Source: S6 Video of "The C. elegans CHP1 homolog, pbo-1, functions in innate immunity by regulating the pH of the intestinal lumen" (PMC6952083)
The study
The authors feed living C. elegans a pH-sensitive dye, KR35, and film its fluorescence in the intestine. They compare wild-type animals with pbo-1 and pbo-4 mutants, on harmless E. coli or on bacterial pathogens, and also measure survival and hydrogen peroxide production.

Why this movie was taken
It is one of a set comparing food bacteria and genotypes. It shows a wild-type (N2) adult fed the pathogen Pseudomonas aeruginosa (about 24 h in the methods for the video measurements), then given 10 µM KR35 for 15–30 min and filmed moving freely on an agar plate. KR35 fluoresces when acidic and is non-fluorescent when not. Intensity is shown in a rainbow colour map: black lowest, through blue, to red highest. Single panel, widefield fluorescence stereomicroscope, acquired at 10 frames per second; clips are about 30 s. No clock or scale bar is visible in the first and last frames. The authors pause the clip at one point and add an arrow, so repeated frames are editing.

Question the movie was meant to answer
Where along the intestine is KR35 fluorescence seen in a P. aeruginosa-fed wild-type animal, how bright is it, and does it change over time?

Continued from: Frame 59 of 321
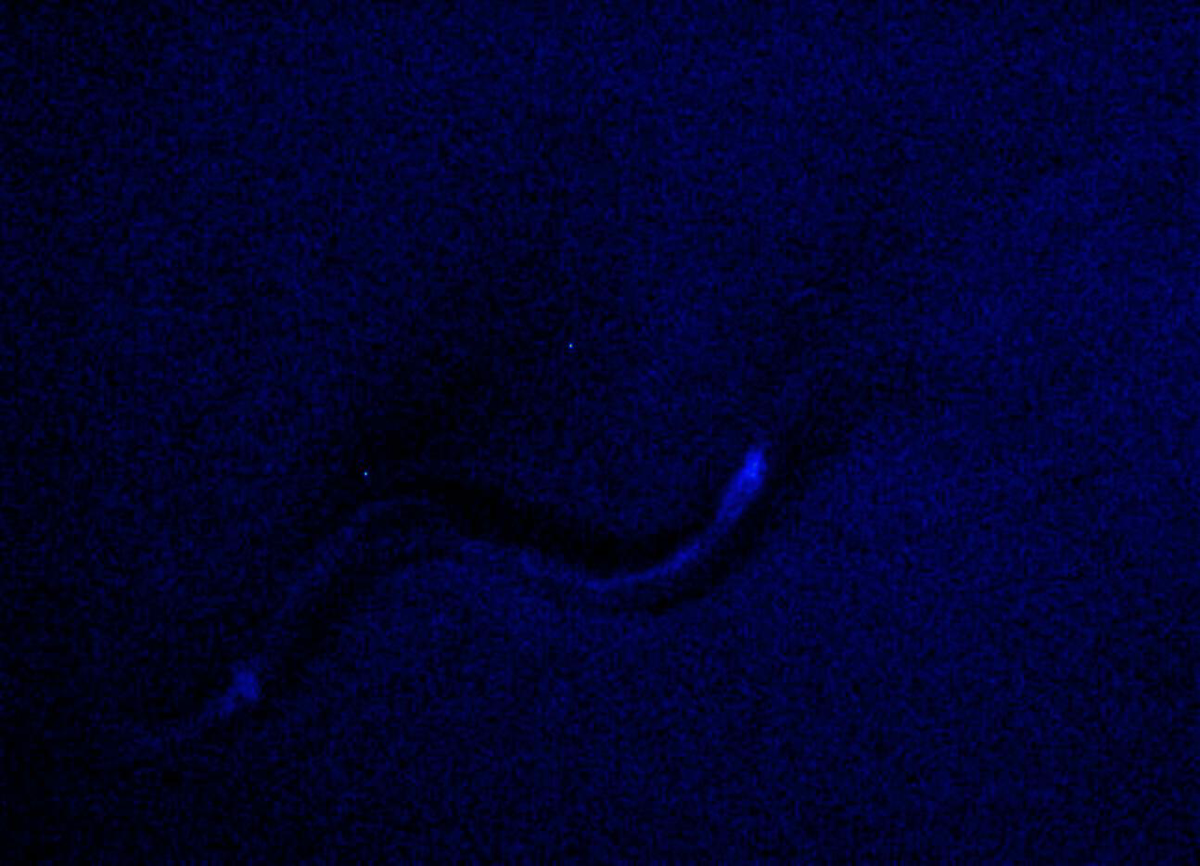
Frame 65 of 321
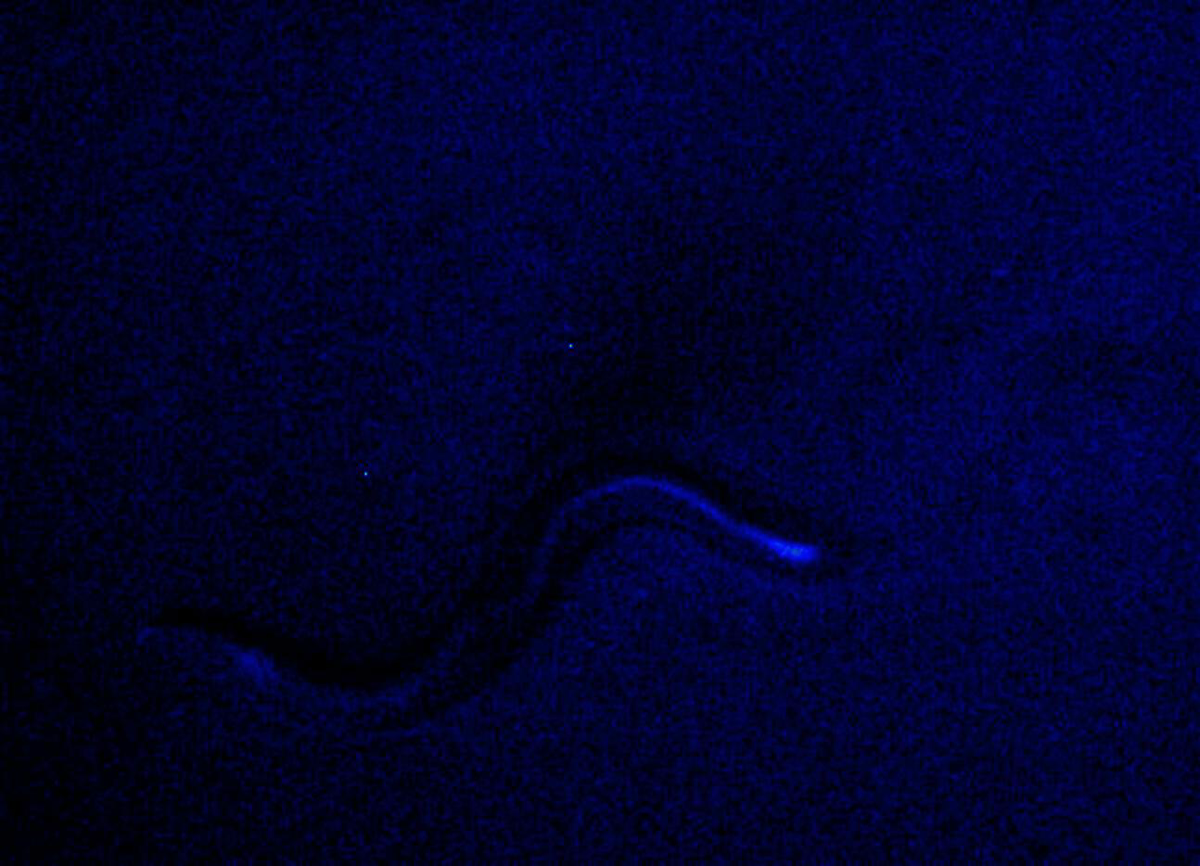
The infected animal's gut stays most acidic posteriorly, and the tail's brief thickening now looks like displacement rather than a posterior body contraction. The posterior lumen splits into two parallel copies, then returns to one narrow stretch. The copies separate only where the tail lies across the direction of displacement. A contracting tail would shorten and widen, not duplicate.

Once single again, the posterior lumen reaches its highest KR35 signal of this interval, then eases while staying strong. The peak coincides with the end of the doubling and a bent tail, so restored focus and compressed contents could account for it without a burst of proton secretion.

The head makes a new opposite bend and the body waves pass tailward, as in forward crawling. By the end, the luminal thread is traceable well into the mid-body, probably because the gut is better focused. The spot behind the pharynx is fainter, so acidity has not shifted to the anterior gut.

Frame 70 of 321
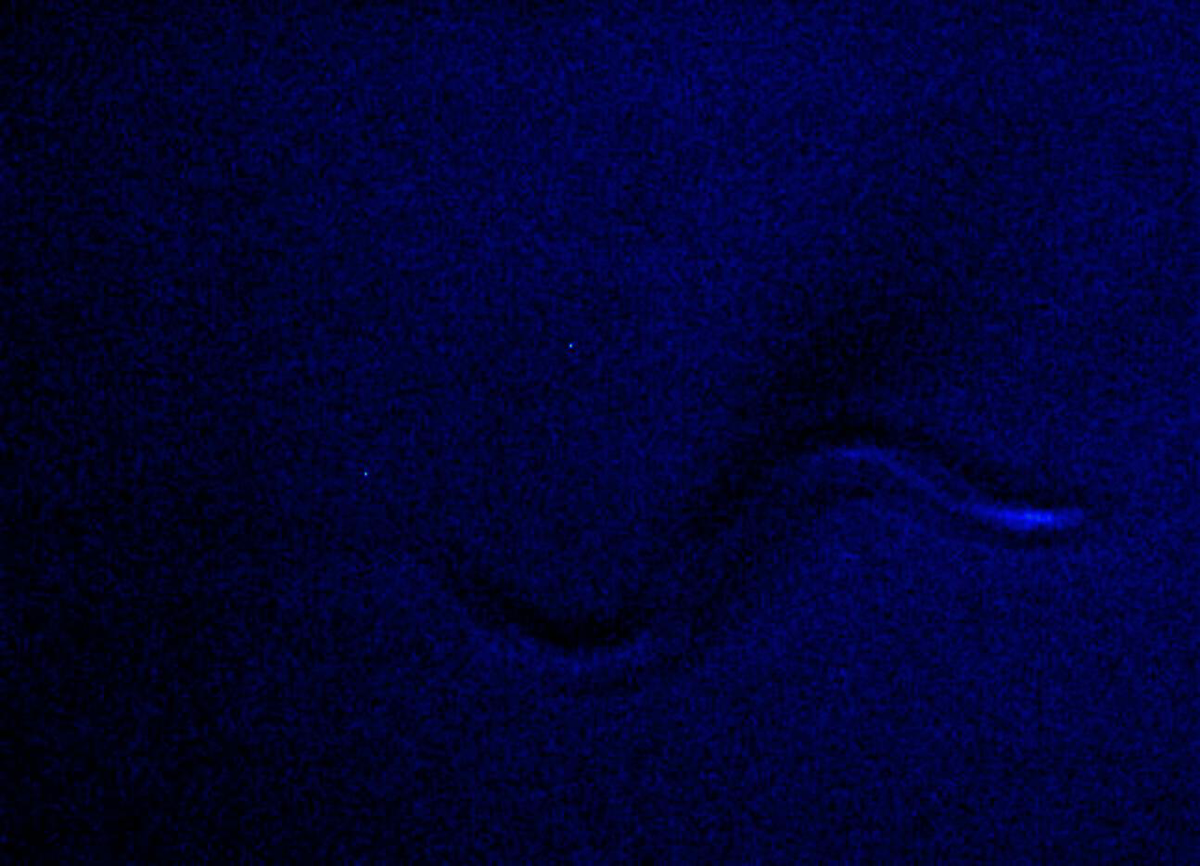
The infected animal's gut keeps its acid in the posterior lumen, and the fading of KR35 further forward is probably displacement blur rather than alkalinization. The posterior peak weakens and broadens during a first tailward shift of the body, returns at least as bright and narrow a tenth of a second later, then smears again during a larger shift and only partly recovers. Proton fluxes would hardly track the shifts this closely.

The whole body travels tailward by about a third of its length while its main bends stay almost unchanged, and a faint dark patch of the surroundings seems to move with it, so the plate was probably moved rather than the worm reversing.

By the end, the tail tip has curved the opposite way, stretching the bright region along the new bend without the clear shortening of a posterior body contraction. The spot behind the pharynx is lost in the smear, so an anterior acid shift cannot be judged at this instant; none appeared while that region was readable.

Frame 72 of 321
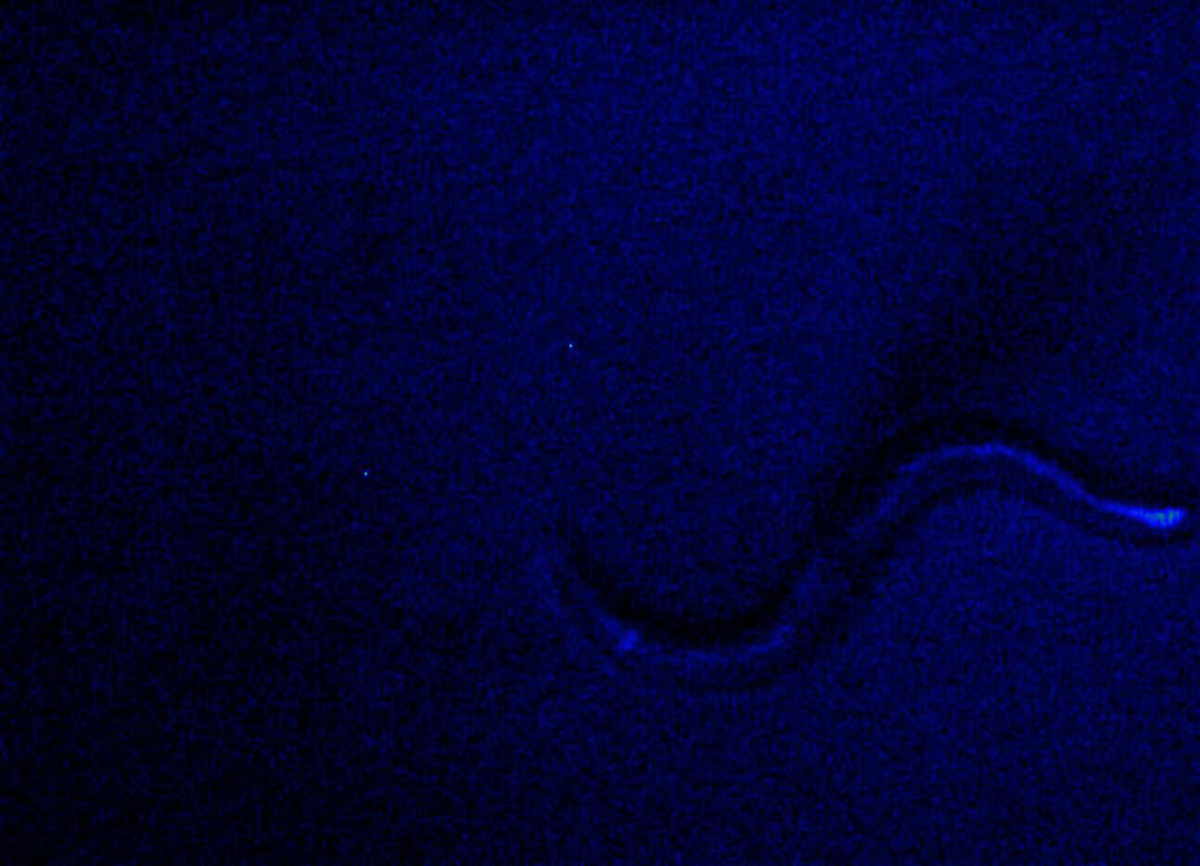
The infected gut still holds its acid in the posterior lumen. KR35 returns there brighter and more compact than before, along with the mid-gut thread and the spot behind the pharynx, as soon as the body images sharply. Midway, the posterior gut appears as two offset copies and the spot is lost, as expected if the animal was displaced during the exposure. This recovery supports the earlier reading that the forward fading was blur, not alkalinization.

The body has again moved tailward with its main bends nearly unchanged, so the plate was probably moved rather than the worm reversing.

The posterior signal now widens from a narrow thread into a short wedge at the rear. Dye-filled contents may have gathered there, but better focus could also raise the peak, and added proton secretion cannot be separated from either. The tail lies at the edge of view, so a posterior body contraction cannot be judged. The spot behind the pharynx stays weak: its return is not an anterior acid shift.

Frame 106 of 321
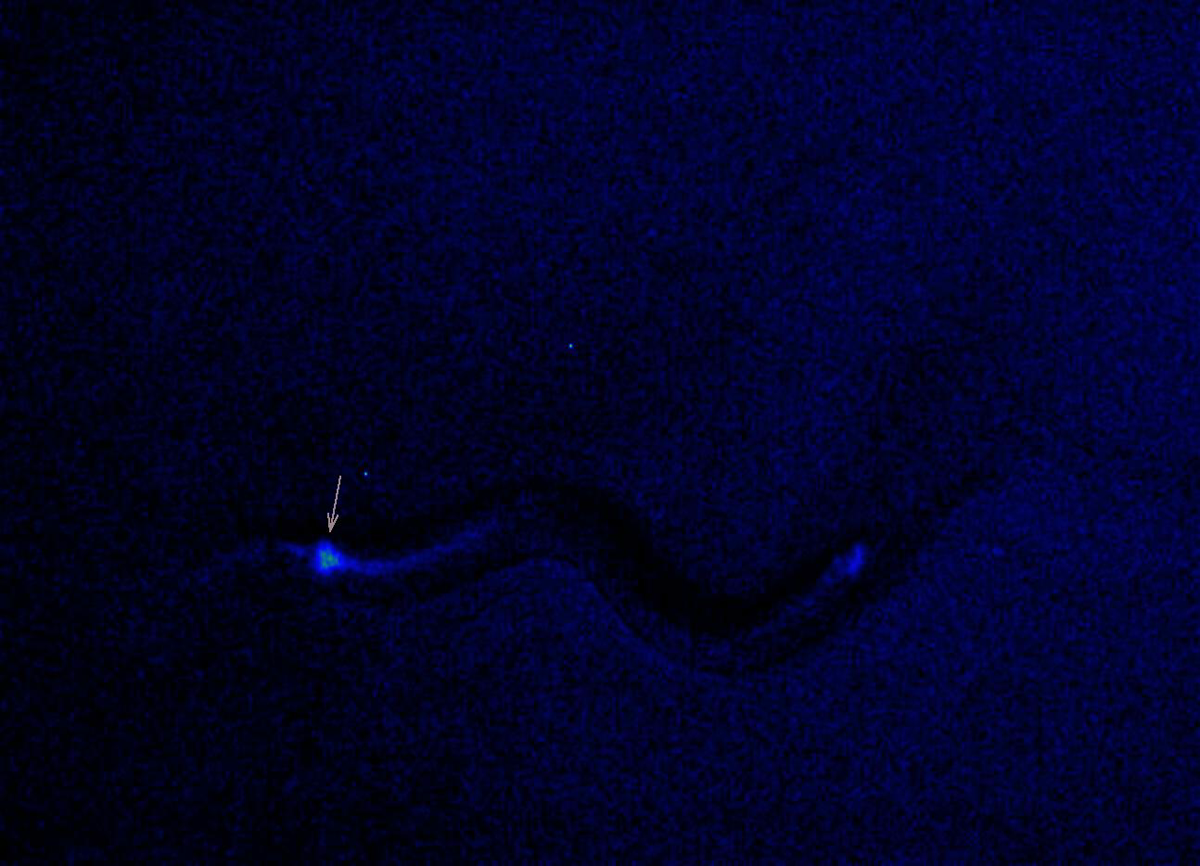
The infected animal's gut now undergoes the anterior acid shift: acidity travels forward into the foremost intestine as it falls posteriorly. The posterior thread first lengthens into mid-body while its rear end becomes compact and kinked. KR35 then brightens in order along the lumen: the stretch just ahead of mid-gut rises and fades again, the anterior lumen lights up about 0.2 s later, and the arrowed spot behind the pharynx follows within another 0.2 s, soon becoming the brightest part of the gut. The posterior signal fades over about 1 s. This ordered change in a well-resolved gut rules out motion blur.

It matches the defecation-linked shift known in healthy animals. A front crossing half the gut this fast suggests that muscle contraction pushes acidic, dye-bearing fluid forward, although a wave of local proton secretion could add to it. The gut also shortens by roughly 6–9% while its rear kinks, as a posterior body contraction would produce; crawling posture makes this probable rather than certain.

The response thus survives *P. aeruginosa* feeding here, though its peak is only moderate on the scale and one event cannot show whether the rhythm is normal.

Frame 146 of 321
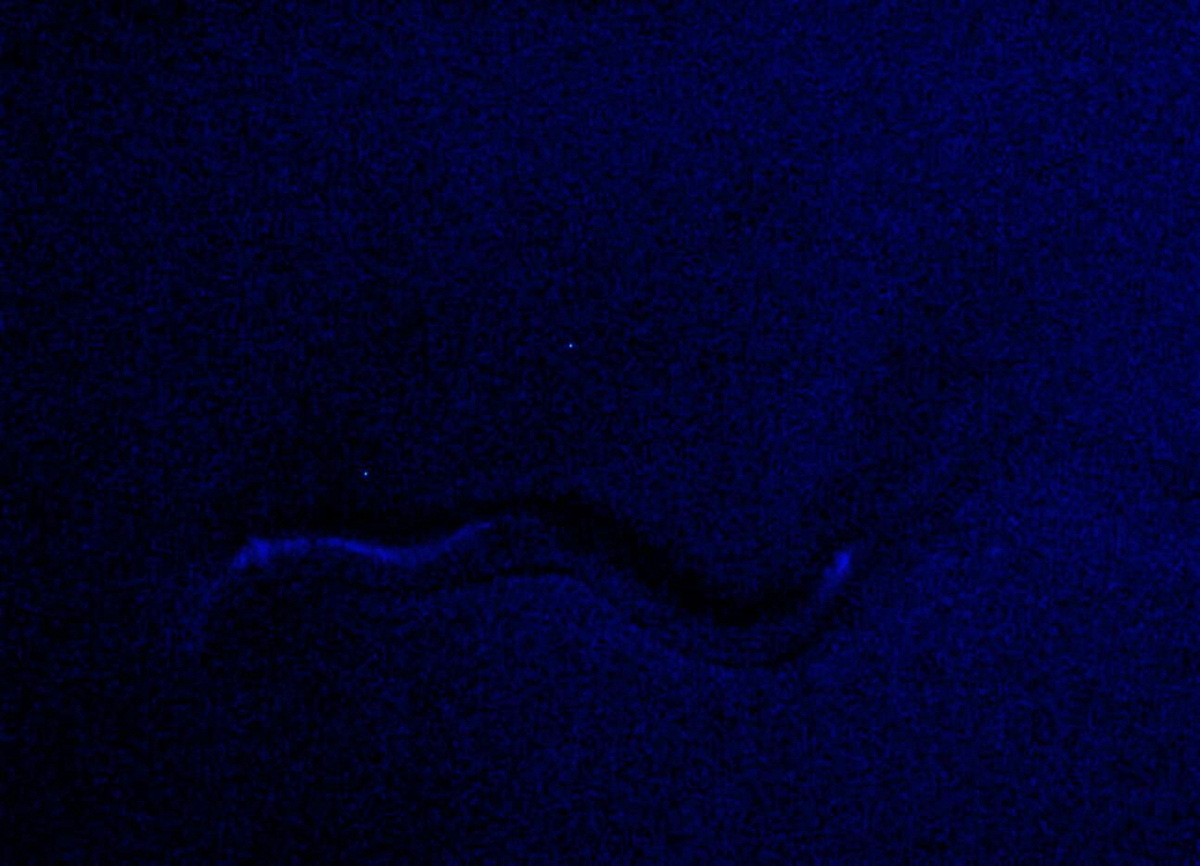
The anterior acid shift is now ending: the foremost intestine loses its KR35 peak, while the lumen just behind it stays acidic. The arrowed pause holds about 3 s of this interval, so the real change is brief. The spot behind the pharynx is still bright when motion resumes, then collapses within 0.7 s into a thread of roughly its earlier strength. Without the pause it has been bright for only about 1.4 s, whereas in healthy animals acidity stays in the anterior region for 3–7 s (PMC9374441); the lumen behind it is still lit, so the two measures are not identical. A thread that stays sharp, with the rear of the gut no dimmer, argues against blur alone. Acidic fluid probably flows back or mixes along the gut; buffering or proton uptake may contribute.

The front of the gut moves forward much more than the tail while the main bends stay nearly in place, and the gut lengthens by about a tenth, back to its usual length. That fits relaxation after a contraction that had packed fluid forward, although a head bend adds uncertainty. Expulsion is not seen. The flash is therefore transient, as in healthy animals, but its timing relative to the next cycle is still unknown.

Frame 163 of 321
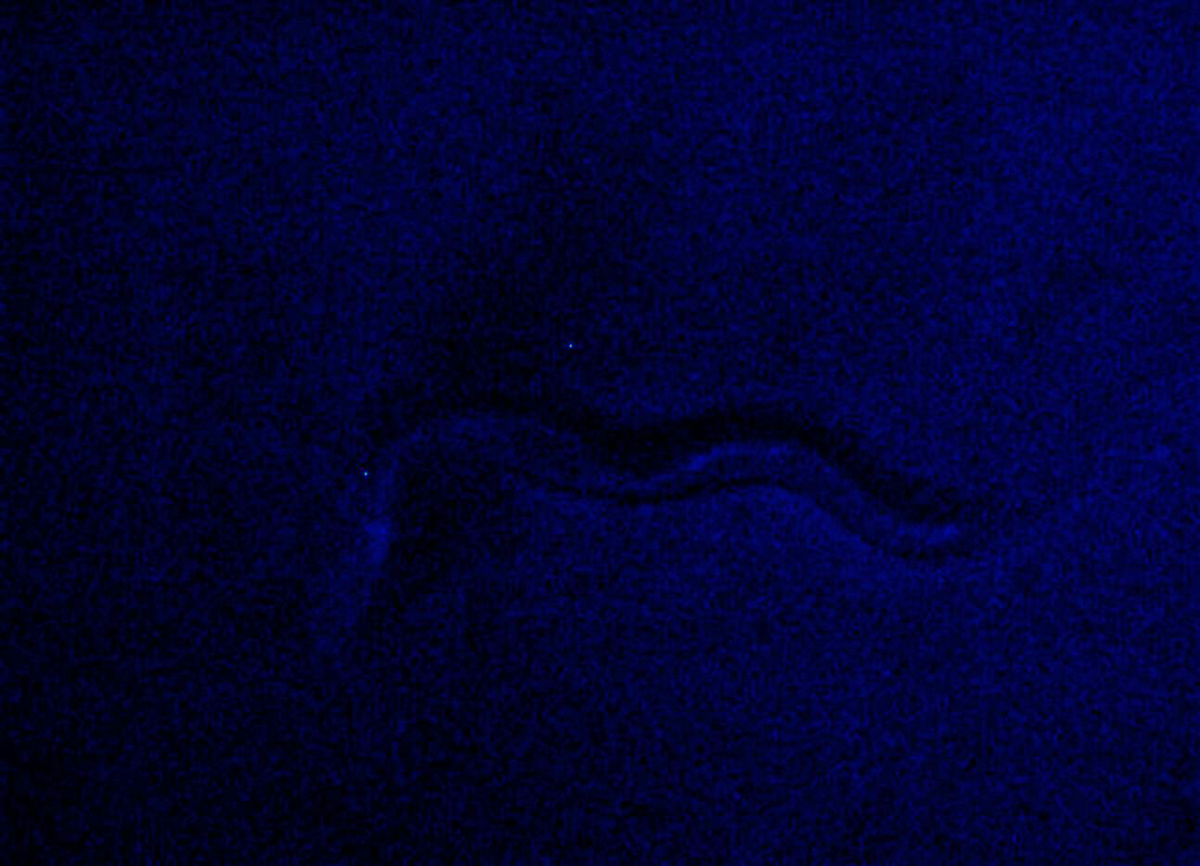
The anterior acid shift has now almost completely dissipated, and the infected gut enters a phase of low KR35 signal throughout. The thread behind the pharynx loses most of its brightness within about 0.6–0.9 s while the body edges stay fairly sharp, so blur alone cannot explain the loss. A faint mid-body stretch then becomes traceable further back. This fits acidic fluid spreading tailward and being diluted or buffered, but the stretch is too weak to show flow, and a slight focus change could reveal it too.

The posterior lumen does not regain its earlier peak: it weakens into a longer, dimmer stretch. Rebuilding the posterior acid store probably takes longer than this interval. Loss of dye by expulsion is possible but not seen.

The animal crawls forward, its head making a deep bend and the wave passing tailward. The later smear and whole-body tailward shift again suggest plate movement, so the final brightness is less reliable than the fading before it.

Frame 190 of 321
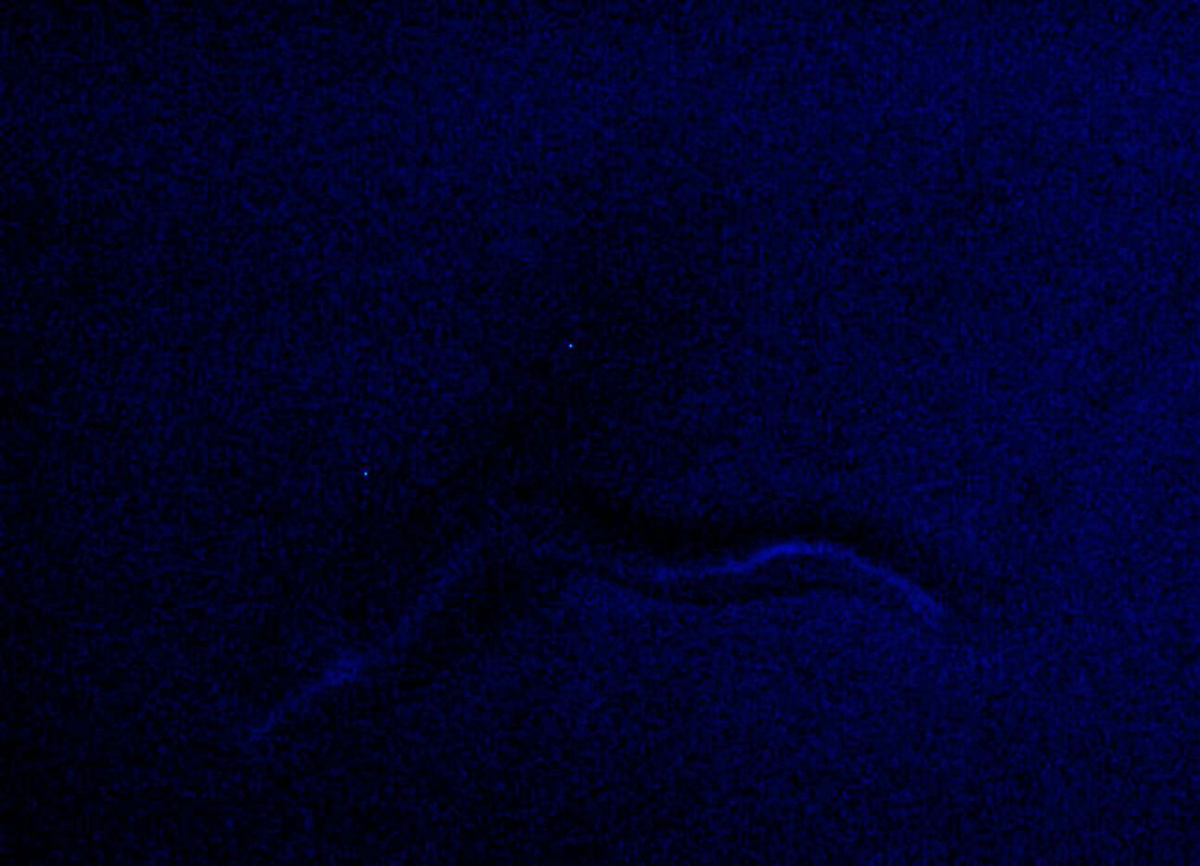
The infected gut is leaving its low-signal phase as the acid store rebuilds from the rear. Over about 2.7 s, KR35 rises in the posterior half of the lumen: two weak patches, one along the rear body bend and one near the tail, join into a continuous bright thread. Part of the first gain may be recovery from smear, but the rise continues over several moments with similarly sharp body edges, so blur alone is unlikely. Renewed proton secretion, perhaps by apical V-ATPase pumps, or backflow of acidic fluid could refill this region; improved focus may contribute.

The peak now sits at the bend ahead of the tail rather than in the terminal stretch, so the earlier distribution is only partly restored. The spot behind the pharynx stays weak, showing no second anterior shift. The head swings and the tail straightens without clear shortening; the late sideways displacement of the whole body is probably plate movement.

